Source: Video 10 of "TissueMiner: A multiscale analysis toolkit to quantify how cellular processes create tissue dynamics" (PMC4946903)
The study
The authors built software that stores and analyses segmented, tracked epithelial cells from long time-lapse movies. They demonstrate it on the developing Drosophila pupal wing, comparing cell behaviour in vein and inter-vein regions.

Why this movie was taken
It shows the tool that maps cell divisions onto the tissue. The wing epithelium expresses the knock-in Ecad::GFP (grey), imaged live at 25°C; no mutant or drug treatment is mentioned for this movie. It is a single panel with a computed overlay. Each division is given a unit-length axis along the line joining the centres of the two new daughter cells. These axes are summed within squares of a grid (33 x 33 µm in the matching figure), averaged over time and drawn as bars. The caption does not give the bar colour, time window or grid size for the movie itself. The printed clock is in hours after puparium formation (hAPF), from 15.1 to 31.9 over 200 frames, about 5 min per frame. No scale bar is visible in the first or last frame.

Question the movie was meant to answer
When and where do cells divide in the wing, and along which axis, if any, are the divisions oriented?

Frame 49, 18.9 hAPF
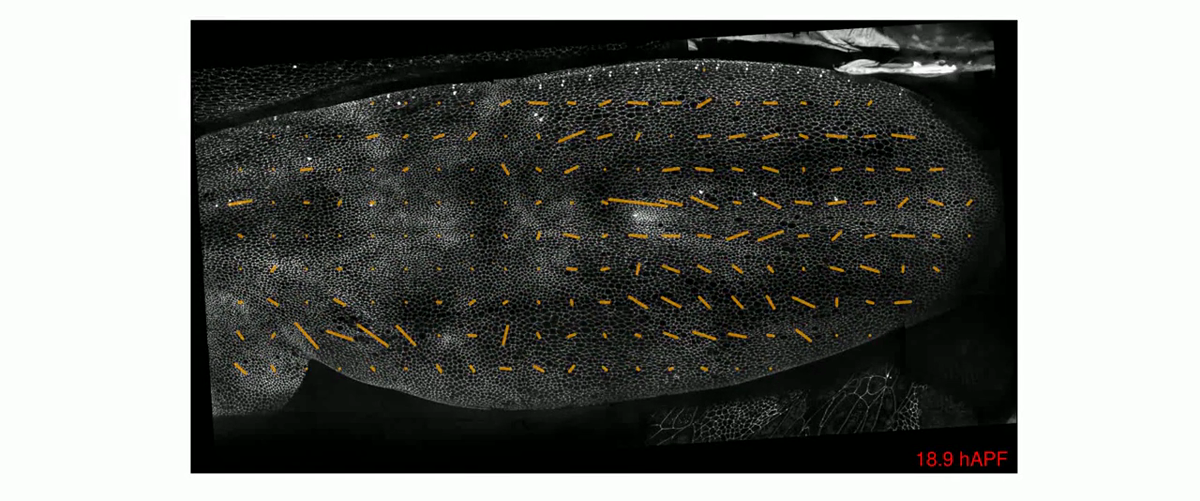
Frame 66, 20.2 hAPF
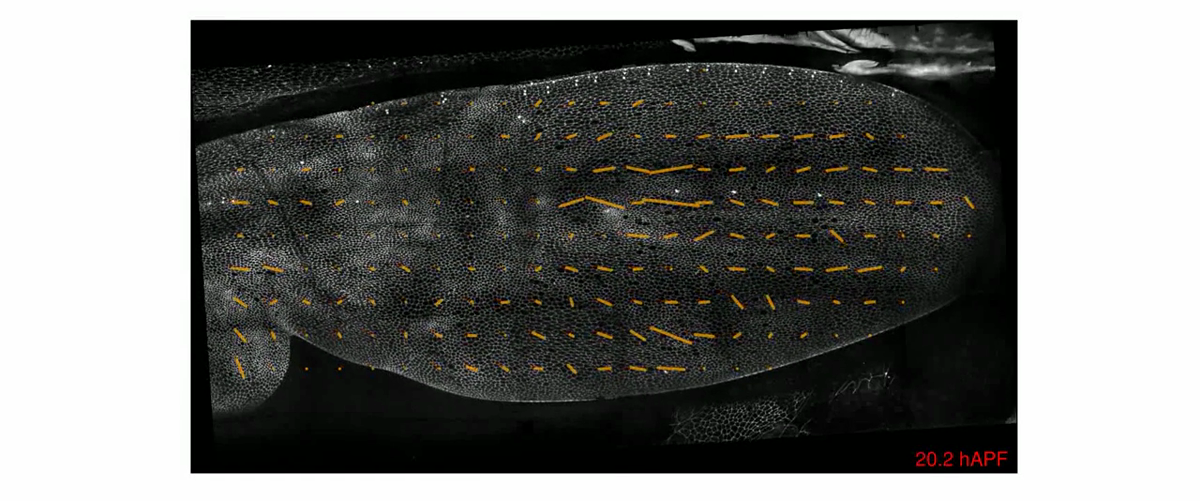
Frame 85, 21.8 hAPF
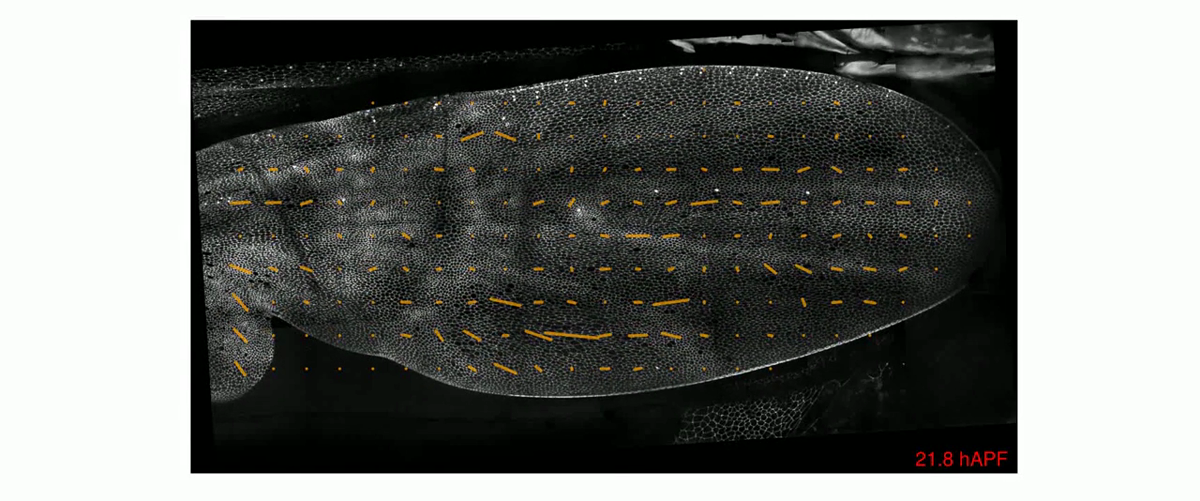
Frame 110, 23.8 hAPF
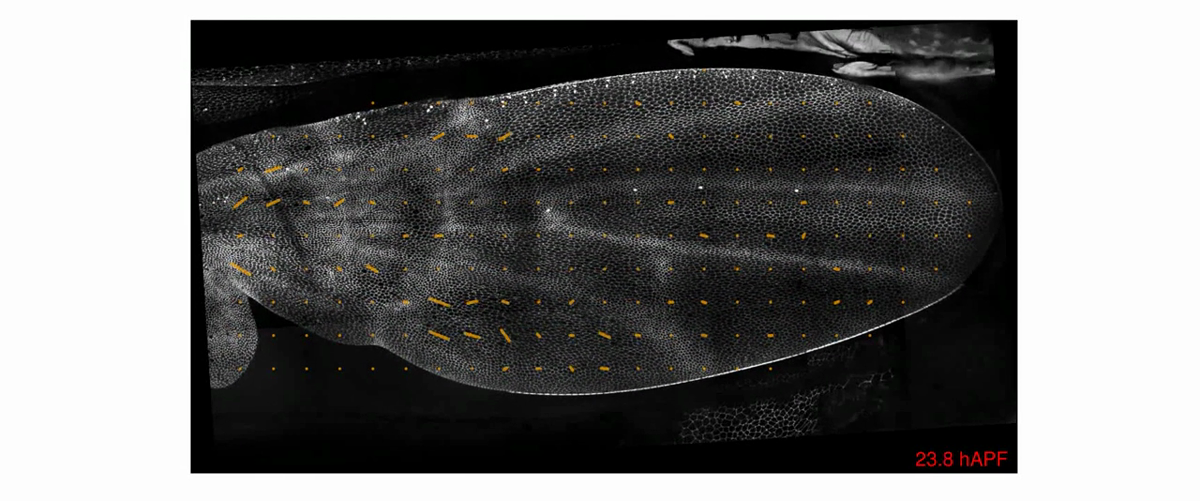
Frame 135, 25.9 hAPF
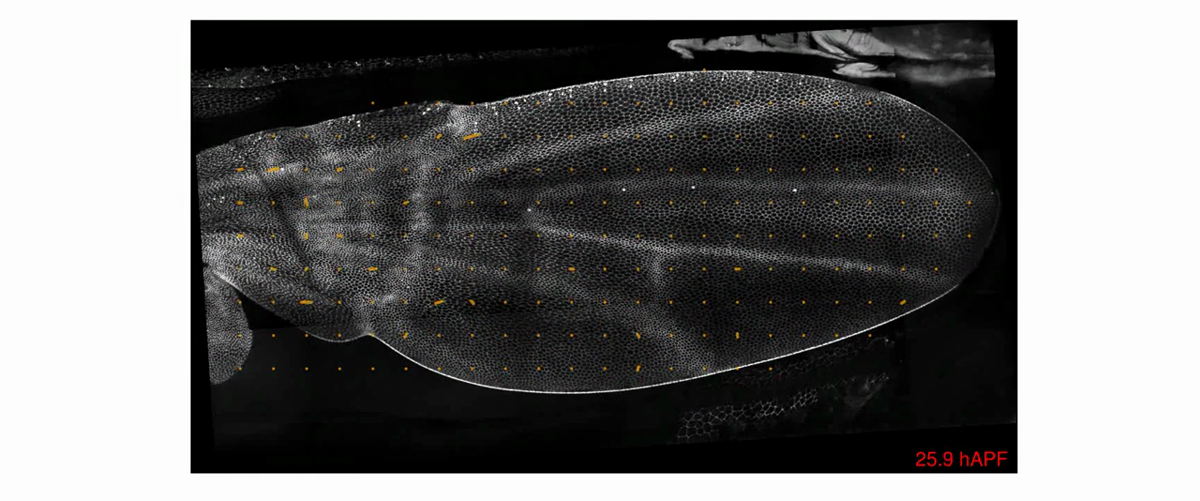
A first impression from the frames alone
The posterior margin becomes a bright continuous line, spreading toward the hinge alongside the retreating division front. Seen: the posterior blade edge has no distinct bright rim early. A thin bright line becomes clear on the more distal margin by about frames 80-85. Near the alula notch it is absent or faint at frames 103-110, then strong by 120-126, and it stays weaker on the alula. The notes do not mention it. Seen over the same hours: the last coherent blade divisions shorten and retreat hingeward along this edge. Inference: margin cells may accumulate E-cadherin, crowd their junctions or turn edge-on as neighbouring cells stop dividing, so a hingeward wave of maturation may follow the division front. A change in sheet curvature that makes the edge project brighter is a strong alternative.

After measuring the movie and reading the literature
Wing-edge "wave" jump follows imaging fields, not cells
The bright line along the rear edge of the fly wing does appear gradually over most of its length, but its apparent final spread to the hinge is a single-frame switch-on, ending at a fixed image position, that points to the imaging and not to a wave passing from cell to cell.

No raw z-stack, focus log or second wing is available, so the cause of what follows is inferred; the pattern itself is measured in one wing.

As the pupal wing reshapes, its posterior edge in Video 10 changes from a dim border to a thin, brilliant E-cadherin line. The first reader saw this line reach the alula notch last, as the final divisions faded there, and suggested a wave of margin maturation. The line is there; the wave is not supported.

I tracked the edge and measured rim brightness in 26 bins. In 7 of 26, all next to the notch, 56-81% of the rise happens at frame 117: +77 grey levels against a typical 1.6, plain by eye. Before that, the bright/dim border sat at x 508-513 in 10 of 11 samples over forty frames while tissue drifted past. A smaller step at frame 84 fills x~720-810. Change spreading from cell to cell should not stop at fixed image positions.

At frame 117 the outline also moves outward, 3.9 px on the alula and 1.3 px on the proximal blade but 0.3 px mid-blade, without a matching interior shift. More of the downturned edge was probably captured. The protocol allows this: 24 overlapping positions, about 30 z-sections each, semi-automated focus, highest-contrast projection, stitching. Against it, the frame-84 step brings no outward shift, so that step's cause stays open.

The order is wrong for a wave: half-rise is early at x 520-560 and 720-740 (frames 72-76), late at 640 (96), and simultaneous at 117 from 380 to 500. Rim and division-bar timing do agree within 6 frames in 12 of 26 bins, but 6 of those rest on the frame-117 step. Correlation is about +0.36 over all bins and about -0.14 over the 19 others (arithmetic on). At x 520-560 the rim is half bright 25-38 frames before the bars fade.

In those 19 bins the rise is mainly gradual, about 19.5-24 hAPF. The wing layers re-appose at about 20 hAPF, and the authors note cells becoming visible late through apposition. An edge flattening into view would brighten; a modest real E-cadherin gain cannot be excluded.

The steps recur in 3 of 4 other movies opened, apparently the same recording; Video 9 is uninformative. This excludes the overlay as cause but replicates nothing. The paper shows the rim in pictures and already plots late division behind L5, while discarding margin cells for poor segmentation. Nearest paper: PMC4574473. I conclude: artefact for the apparent spread to the notch, probably ordinary geometry for the rest.

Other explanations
(a) Hingeward maturation wave coupled to the end of division: ~0.03. For: divisions do fade later proximally, and rim and bar times agree within 6 frames in 12 of 26 bins. Correlation of half-rise with last-bar time is about +0.36 over all 26 bins, but about -0.14 over the 19 bins without the dominant step (my arithmetic from the values). Against: one-frame switch-on over ~130 px, stationary border, and at x 520-560 the rim is half bright 25-38 frames BEFORE bars fade. At x 760-800 it comes 12-19 frames after. Bars are net, time-averaged orientation, only a proxy for division rate; the x 380 bin (last bar 57) is probably unreliable because margin cells are not tracked.
(b) Edge-on geometry from flattening alone: ~0.05 for the whole pattern, ~0.7 for the gradual part. It cannot make 5-min steps with a fixed border.
(c) A true rise of margin E-cadherin, without a wave, contributing to the gradual part: ~0.2. Not separable from tilt in a 2D projection; untested.
(d) Display scaling, bleaching or overlay: ~0.02. Background and interior do not jump at 117, and the step is present under three other overlays.
(e) Fast physical movement of the edge at 117: ~0.02. Interior does not shift with it.

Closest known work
Nearest: PMC4574473 (opened, Methods read), companion study from the same laboratory. Same: the imaging protocol (24 positions, ~30 z-sections, semi-automated focus, contrast projection, stitching) and late visibility of cells through layer apposition. Differs: passages read do not describe rim brightness or its steps.
PMC8254216 (opened in passages): projection errors are large at steep epithelium borders; concerns cell area in other tissues, not edge brightness.
PMC10897427 (opened in passages): second apposition of wing layers at 20 hAPF, matching the timing of the gradual part; no margin E-cadherin measurement seen.
PMC10843330 (opened in passages): later pupal wing imaging with projection and stitching; no rim result seen.
What is left as new: only the dating of the frame-84 and frame-117 steps in this recording, a caution for users, not biology.

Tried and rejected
A first edge tracker followed debris below the wing and was discarded; a bounded tracker was checked by overlay and used, but fails at x>890 after about frame 145, so those values were ignored. A brightest-pixel test on the alula edge showed no jump (117 to 118 range); its box held interior cells, and the outline-position test did show one. Alula outline is noisy after the jump (255.9-259.0). Whole-image frame differences did not flag frame 117, so there is no global cut or splice. Outer-edge test at frame 84 was negative. Orange bars were measured as pixel area near the edge, a proxy only.

